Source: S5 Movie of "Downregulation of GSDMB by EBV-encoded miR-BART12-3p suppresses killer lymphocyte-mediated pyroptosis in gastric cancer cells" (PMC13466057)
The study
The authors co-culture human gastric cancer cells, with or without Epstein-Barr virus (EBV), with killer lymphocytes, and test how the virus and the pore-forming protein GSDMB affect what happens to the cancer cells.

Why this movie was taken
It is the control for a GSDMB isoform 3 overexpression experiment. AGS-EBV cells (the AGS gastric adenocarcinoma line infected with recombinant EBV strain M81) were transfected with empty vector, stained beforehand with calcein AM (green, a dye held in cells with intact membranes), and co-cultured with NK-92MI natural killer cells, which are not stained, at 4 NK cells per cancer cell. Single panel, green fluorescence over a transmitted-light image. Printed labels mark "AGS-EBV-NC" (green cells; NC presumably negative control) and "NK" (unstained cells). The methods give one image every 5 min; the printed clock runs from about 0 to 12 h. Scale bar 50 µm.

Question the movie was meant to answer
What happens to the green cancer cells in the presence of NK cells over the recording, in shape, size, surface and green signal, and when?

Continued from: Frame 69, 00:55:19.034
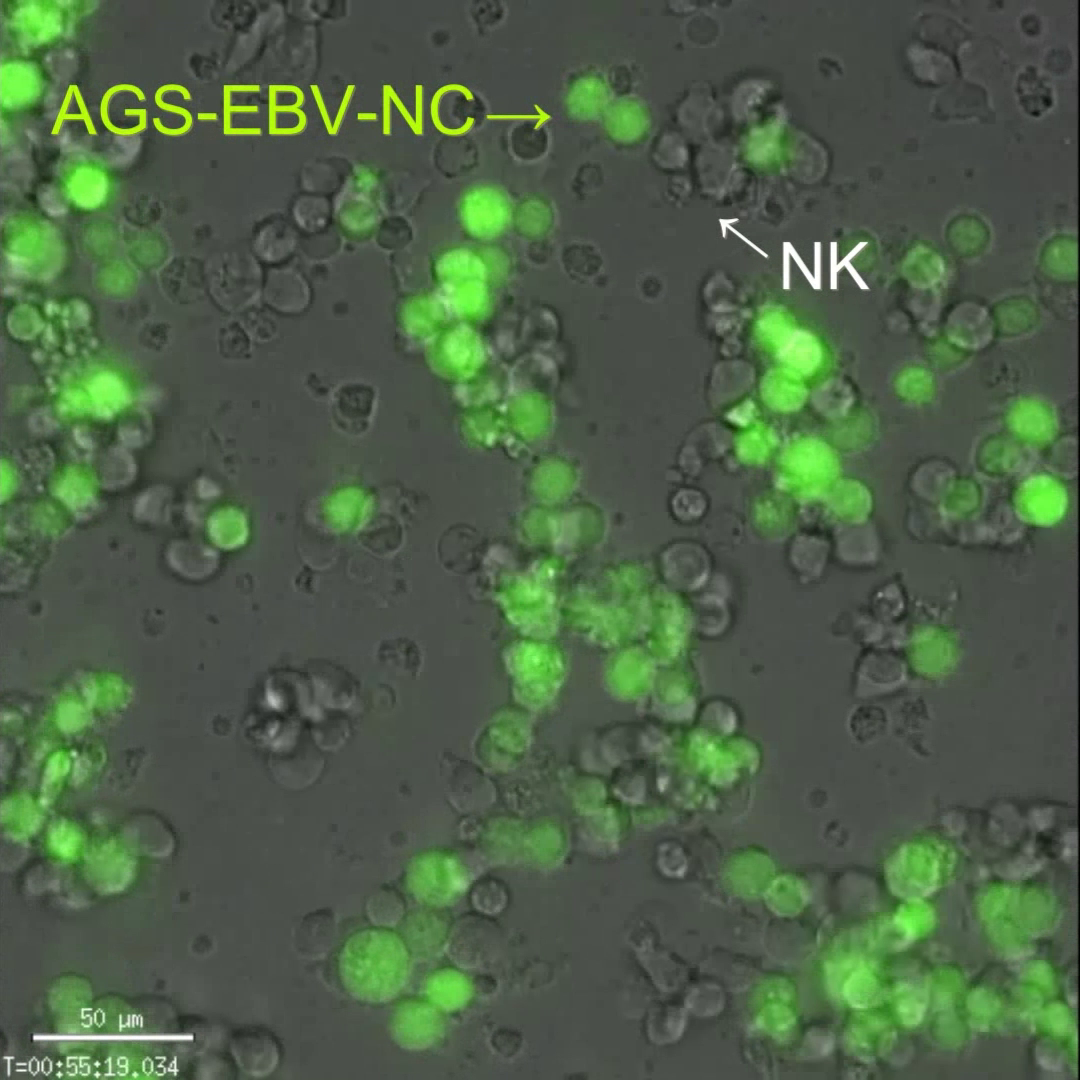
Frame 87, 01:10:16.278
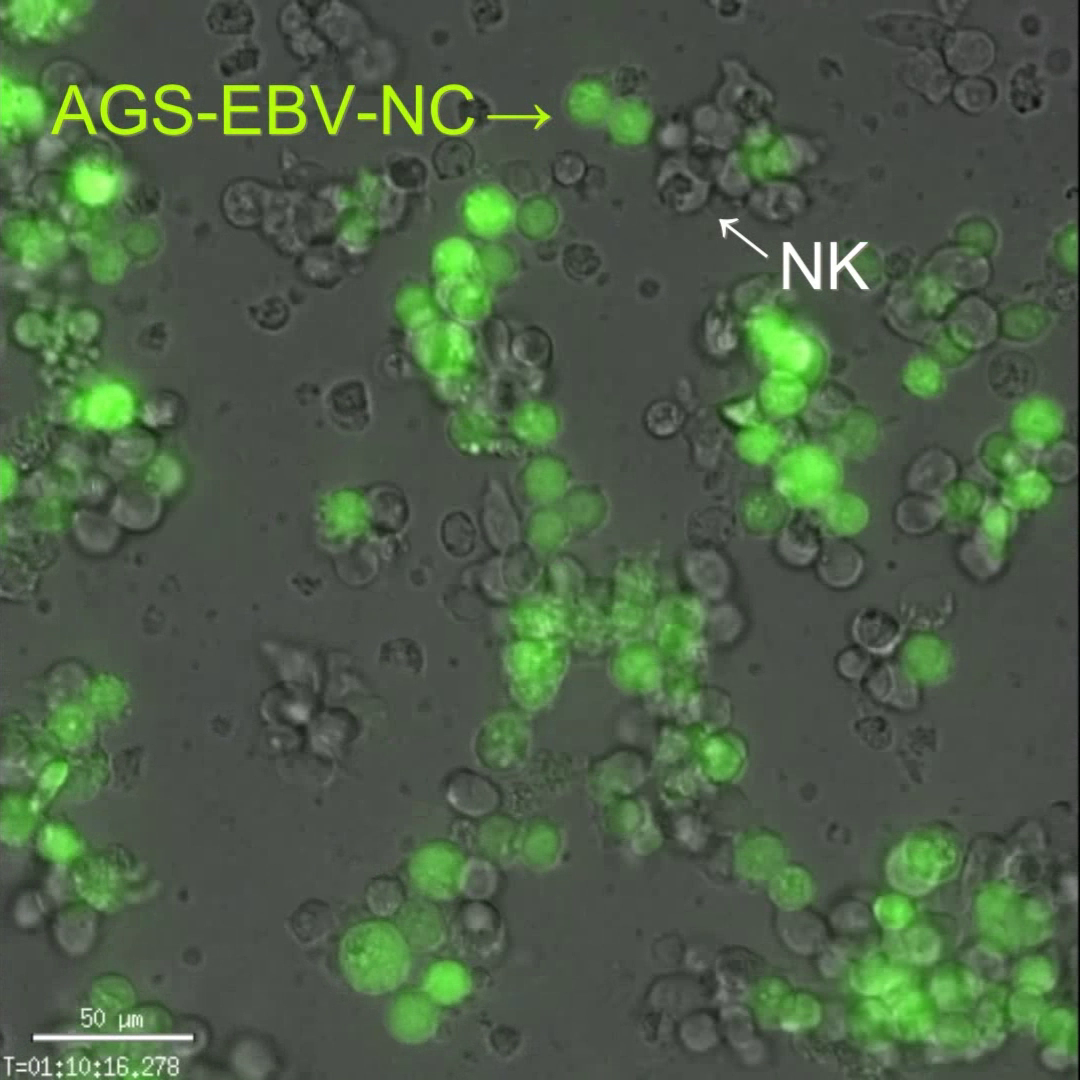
NK attack is spreading unevenly, and two targets show that damage need not end in immediate loss of the membrane. The big cell of the lower right central network, a mass of blebs earlier, has drawn together by 60–65 minutes into a compact bright body beside pale debris; at 70 this core sits inside a paler, rounded, labelled outline. A condensed apoptotic core with a swelling bleb, or a cell retracting its blebs, could look like this.

The lone cancer cell furthest left of the chain widens from about 16 to 18–19 µm by 60 minutes with little change in total dye. By 65 its NK cells have apparently hauled it about 20 µm into the left-hand group, and about a fifth of its calcein signal goes. Slight swelling with limited leakage, through perforin or GSDMB pores, would fit, but focus and overlying killers could contribute; at 70 it is still round and labelled.

Its lone neighbour, still smooth at 65 minutes, is studded with small labelled blebs by 70, and a large cell in the upper-left group becomes lobed in the same interval. Near the right edge, a round bright cell is replaced by smaller and elongated labelled pieces beside NK cells. Retained dye again favours apoptosis.

The bright left-hand cell called ragged at 55 minutes is round again by 60, so that was probably overlap or transient deformation.

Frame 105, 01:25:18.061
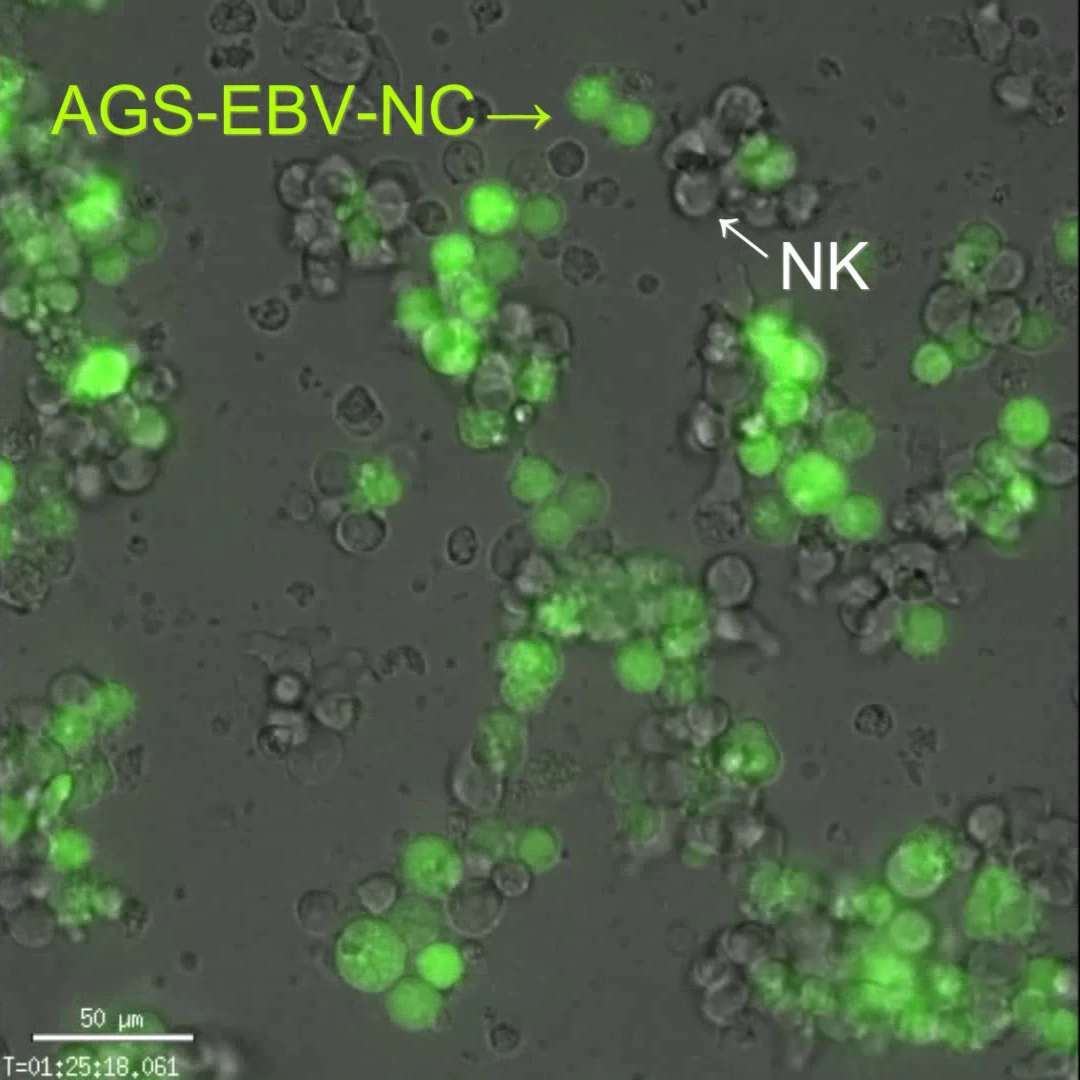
NK attack has now reached the edge of the large lower cluster, probably starting apoptosis in cells that had stayed smooth. The two smooth cells on its left margin turn knobbly by 75 minutes, and by 85 they are a cluster of small labelled lobes, while neighbouring outlines along the cluster's lower edge also become bumpy. The calcein stays in the lobes, so contractile blebbing fits better than one large rupture.

The big blebbed cell at the lower right of the central network takes an unexpected turn. The paler outline around its bright core fills with dye, and by 85 minutes it is a rounded, labelled body about 17 µm across with a few bright inclusions. The cell may be retracting its blebs, or a dying core may be swelling while its membrane still seals; either way calcein is held.

The studded lone cell left of the chain is also changeable: its blebs gather on one side at 75 minutes, it looks rounder at 80, and it is lobed again at 85, still labelled. Blebs that extend and retract would explain this, though rotation could contribute.

In the lower central arm, small labelled bodies fade as NK cells crowd in, suggesting late leakage or masking by the killers. The lone cell at right remains round and labelled despite an adjacent NK clump.

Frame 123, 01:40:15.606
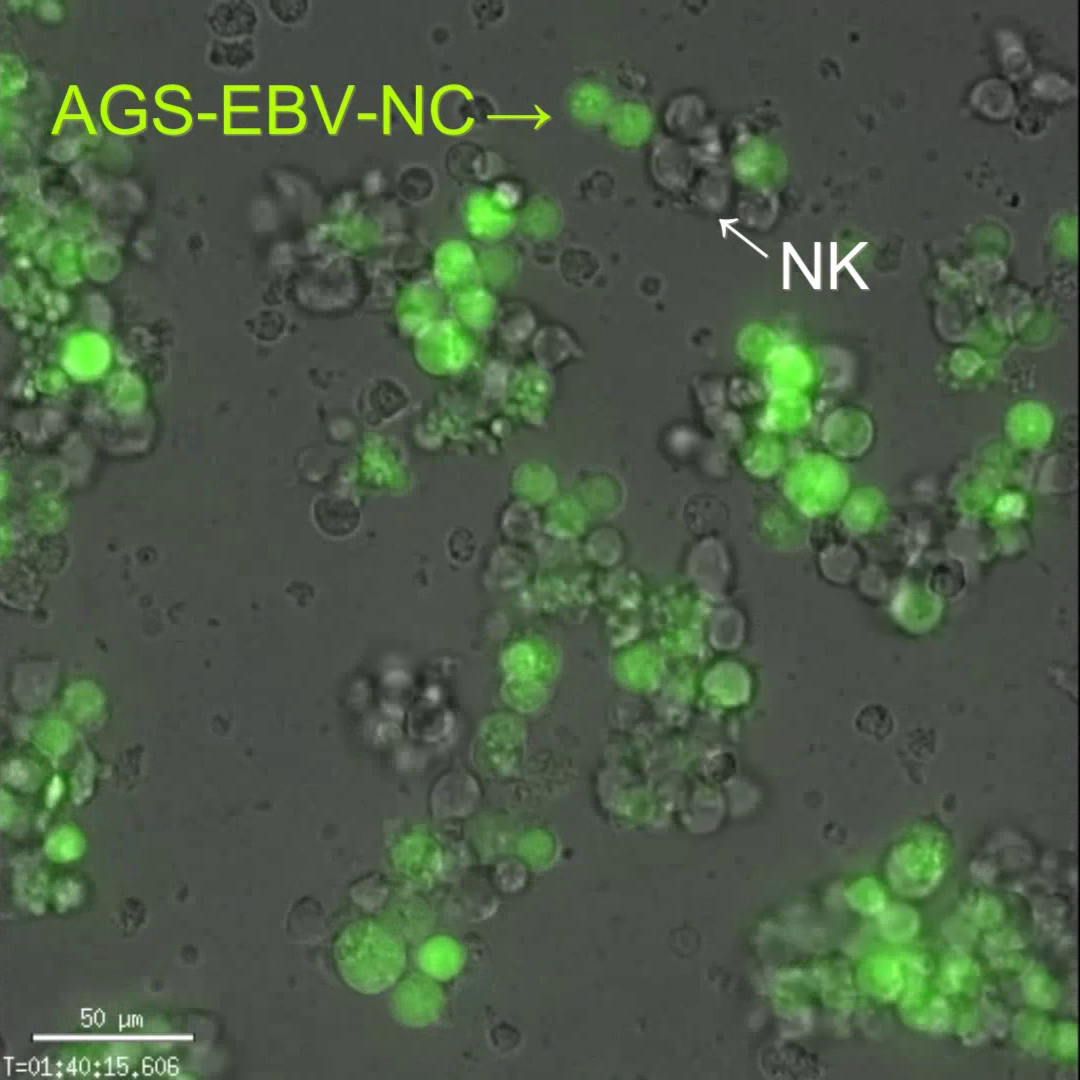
Apoptotic break-up is now advancing through cells that had already begun to bleb, and some membranes are failing. The bumpy cells across the top of the lower central arch separate by 90 minutes into small bodies, and by 100 they are dim speckles among NK cells, as expected when fragments leak late. At the lower end of the upper chain, two labelled cells become a spray of calcein-bearing globules by 95 minutes.

The brightest cell of the upper-left group loses its signal more abruptly, between 85 and 90 minutes. Perforin damage or GSDMB pores could do this; no swelling is seen beforehand, and no equally bright cell appears nearby.

The big cell that had blebbed at the lower right of the central network goes the other way. By 90–95 minutes it is a smooth, evenly labelled sphere about 16 µm across, down from 22 µm before the attack, and by 100 it has been carried up against the arch. Blebbing therefore does not always lead quickly to a leaky corpse, although whether this cell is recovering or dying slowly cannot be seen.

The studded lone cell left of the chain stays ragged and labelled even after its large NK neighbour moves off, so its death programme probably no longer needs contact. The lone cell at right now has uneven dye beneath NK cells, a possible early hit or just masking.

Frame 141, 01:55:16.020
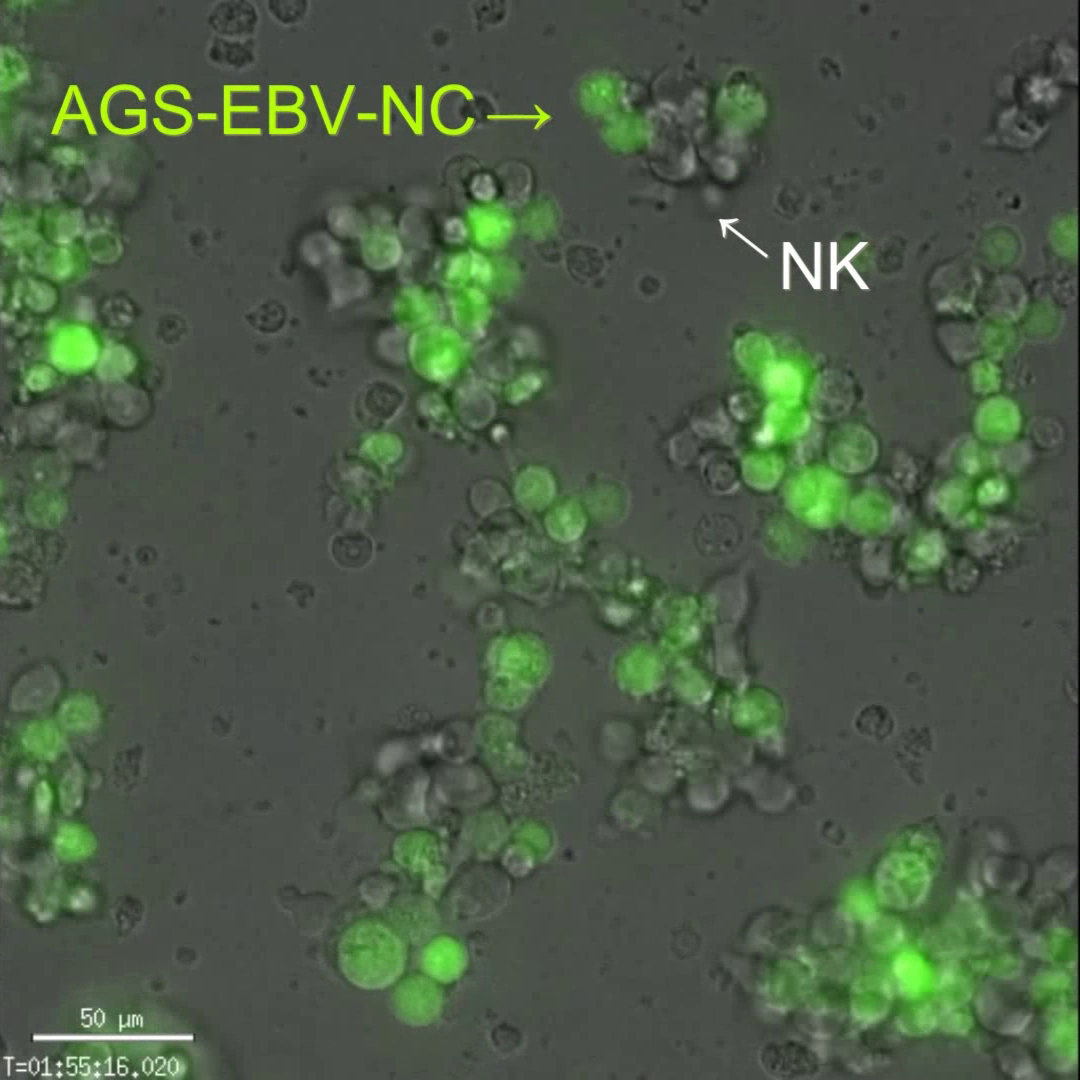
Several cancer cells that had stayed smooth now appear to enter apoptosis, while earlier victims lose their remaining dye. The lone cell at right, only unevenly labelled at 100 minutes, is bumpy by 105, smoother at 110 and a smaller, blebbed body drawn into the NK clump by 115, so the earlier unevenness was probably not just masking. Blebs that come and go on a shrinking, labelled cell fit actomyosin contraction rather than lytic swelling. The labelled pair near the top also turns lobed. The cell that had blebbed and then rounded up sits at the right side of the lower central arch; it is drawn to a point toward its neighbours at 105 minutes and displaced beside an elongated NK cell by 115, probably by pulling, and still holds its calcein.

The studded lone cell left of the chain has condensed to one small bright body beside nearly unlabelled debris. Speckles across the top of the arch have largely lost calcein, consistent with late leakage from fragments.

The tight NK clump has moved about 20 µm onto the lower-left arm, probably seeking new targets. It exposes no labelled cell where it sat, as expected if its earlier target there lost its dye.

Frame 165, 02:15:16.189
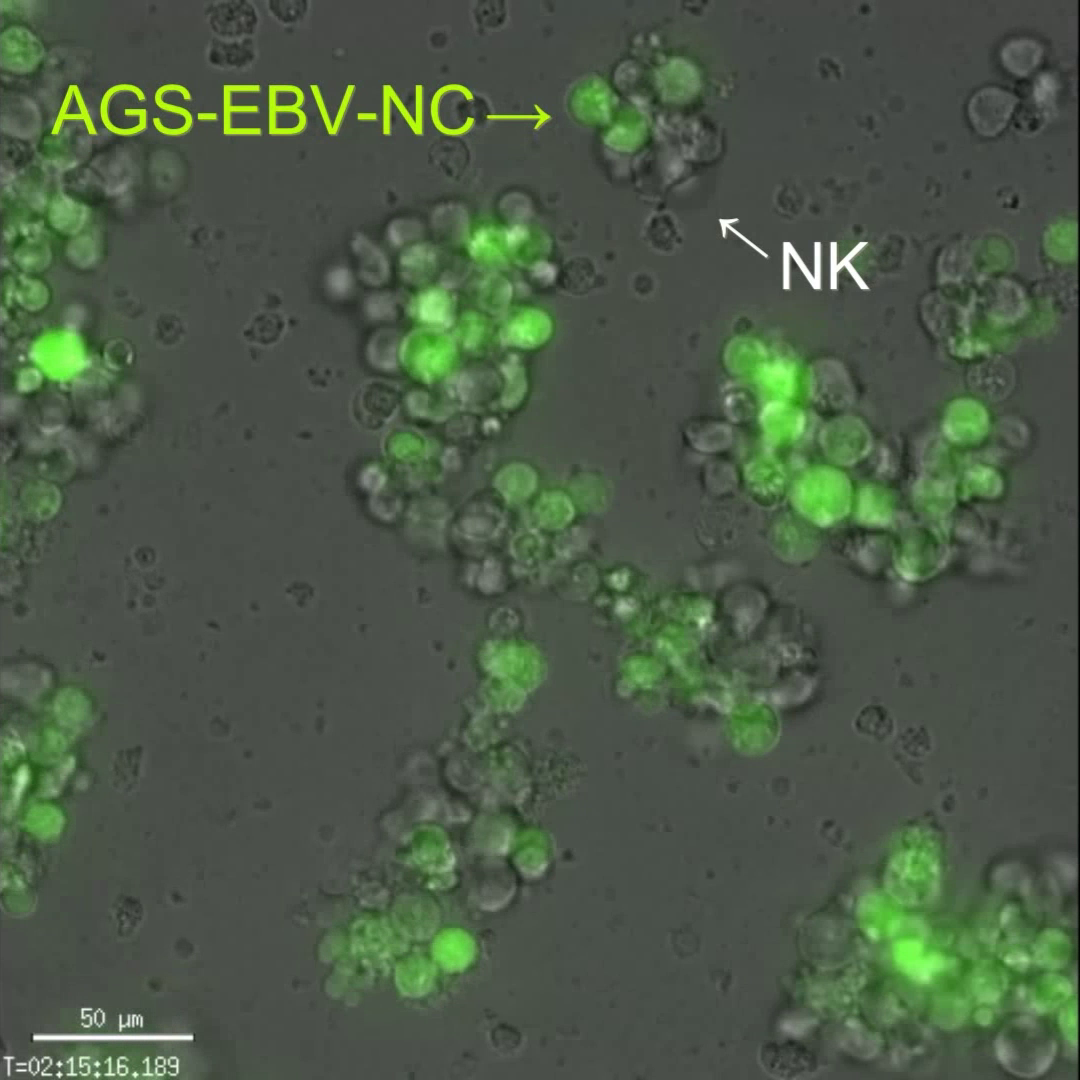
NK attack has now reached the largest cell of the lower central group, a long-standing survivor that probably enters apoptosis. It is smooth at 115 minutes, knobbly by 120, and by 135 a collection of small, dimmer calcein-bearing lobes. With no ballooning beforehand, rapid actomyosin-driven blebbing fits best, with some leakage possibly following. The two bright cells beside it still hold their dye, so even adjacent targets die at different times.

A smooth cell on the left arm of the right-hand network follows the same route, turning speckled by 130 minutes. At the right end of the lower central arch, the NK clump shifts about 20 µm onto labelled cells by 120 minutes, and one round target there breaks into lobes. Elongated NK cells also crawl between the upper chain and the arch, then gather into clumps, fitting continued search for targets.

The labelled cells near the top look rounder again, so their earlier lobing was probably transient or due to overlap, not committed death.

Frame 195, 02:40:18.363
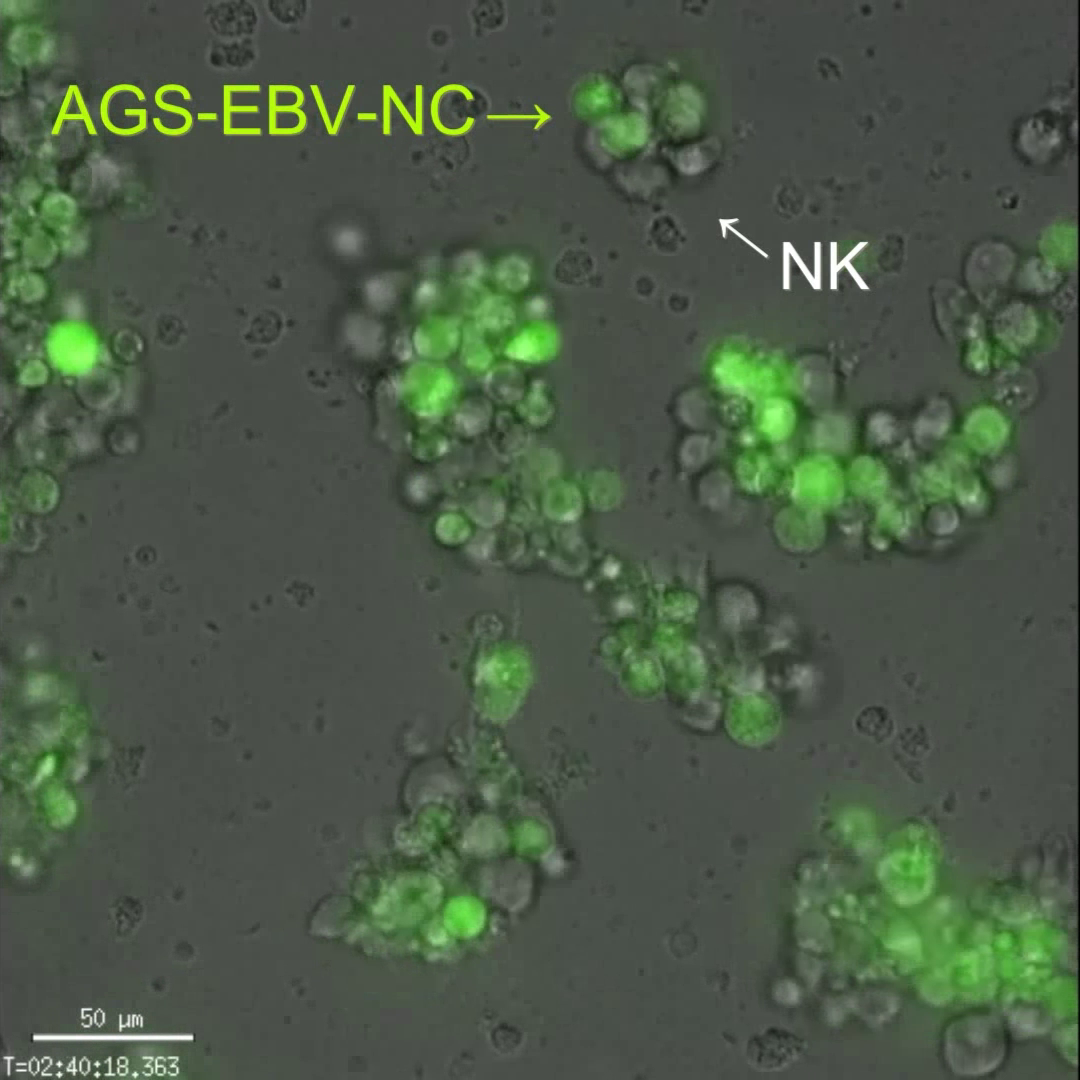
NK cells are now pulling the cancer cells into tighter clusters while killing continues one target at a time. The upper chain draws together and the right-hand network becomes a more compact arc, with killers lining their margins. NK traction and homotypic adhesion probably drive this, along with the loss of cell volume as targets break up.

At the tip of the right-hand network's left arm, bright cells that were still fairly smooth at 155 minutes are a knot of labelled lobes by 160, again fitting fast apoptotic blebbing. In the lower central group, one of the two bright survivors becomes small labelled bodies while the other stays round.

A round cell at the lower end of the upper chain behaves differently: it fades from about 150 minutes without clear blebbing or ballooning, while its neighbour stays labelled. Leakage through perforin or GSDMB pores is possible, but a focus shift or overlying NK cells could also dim it.

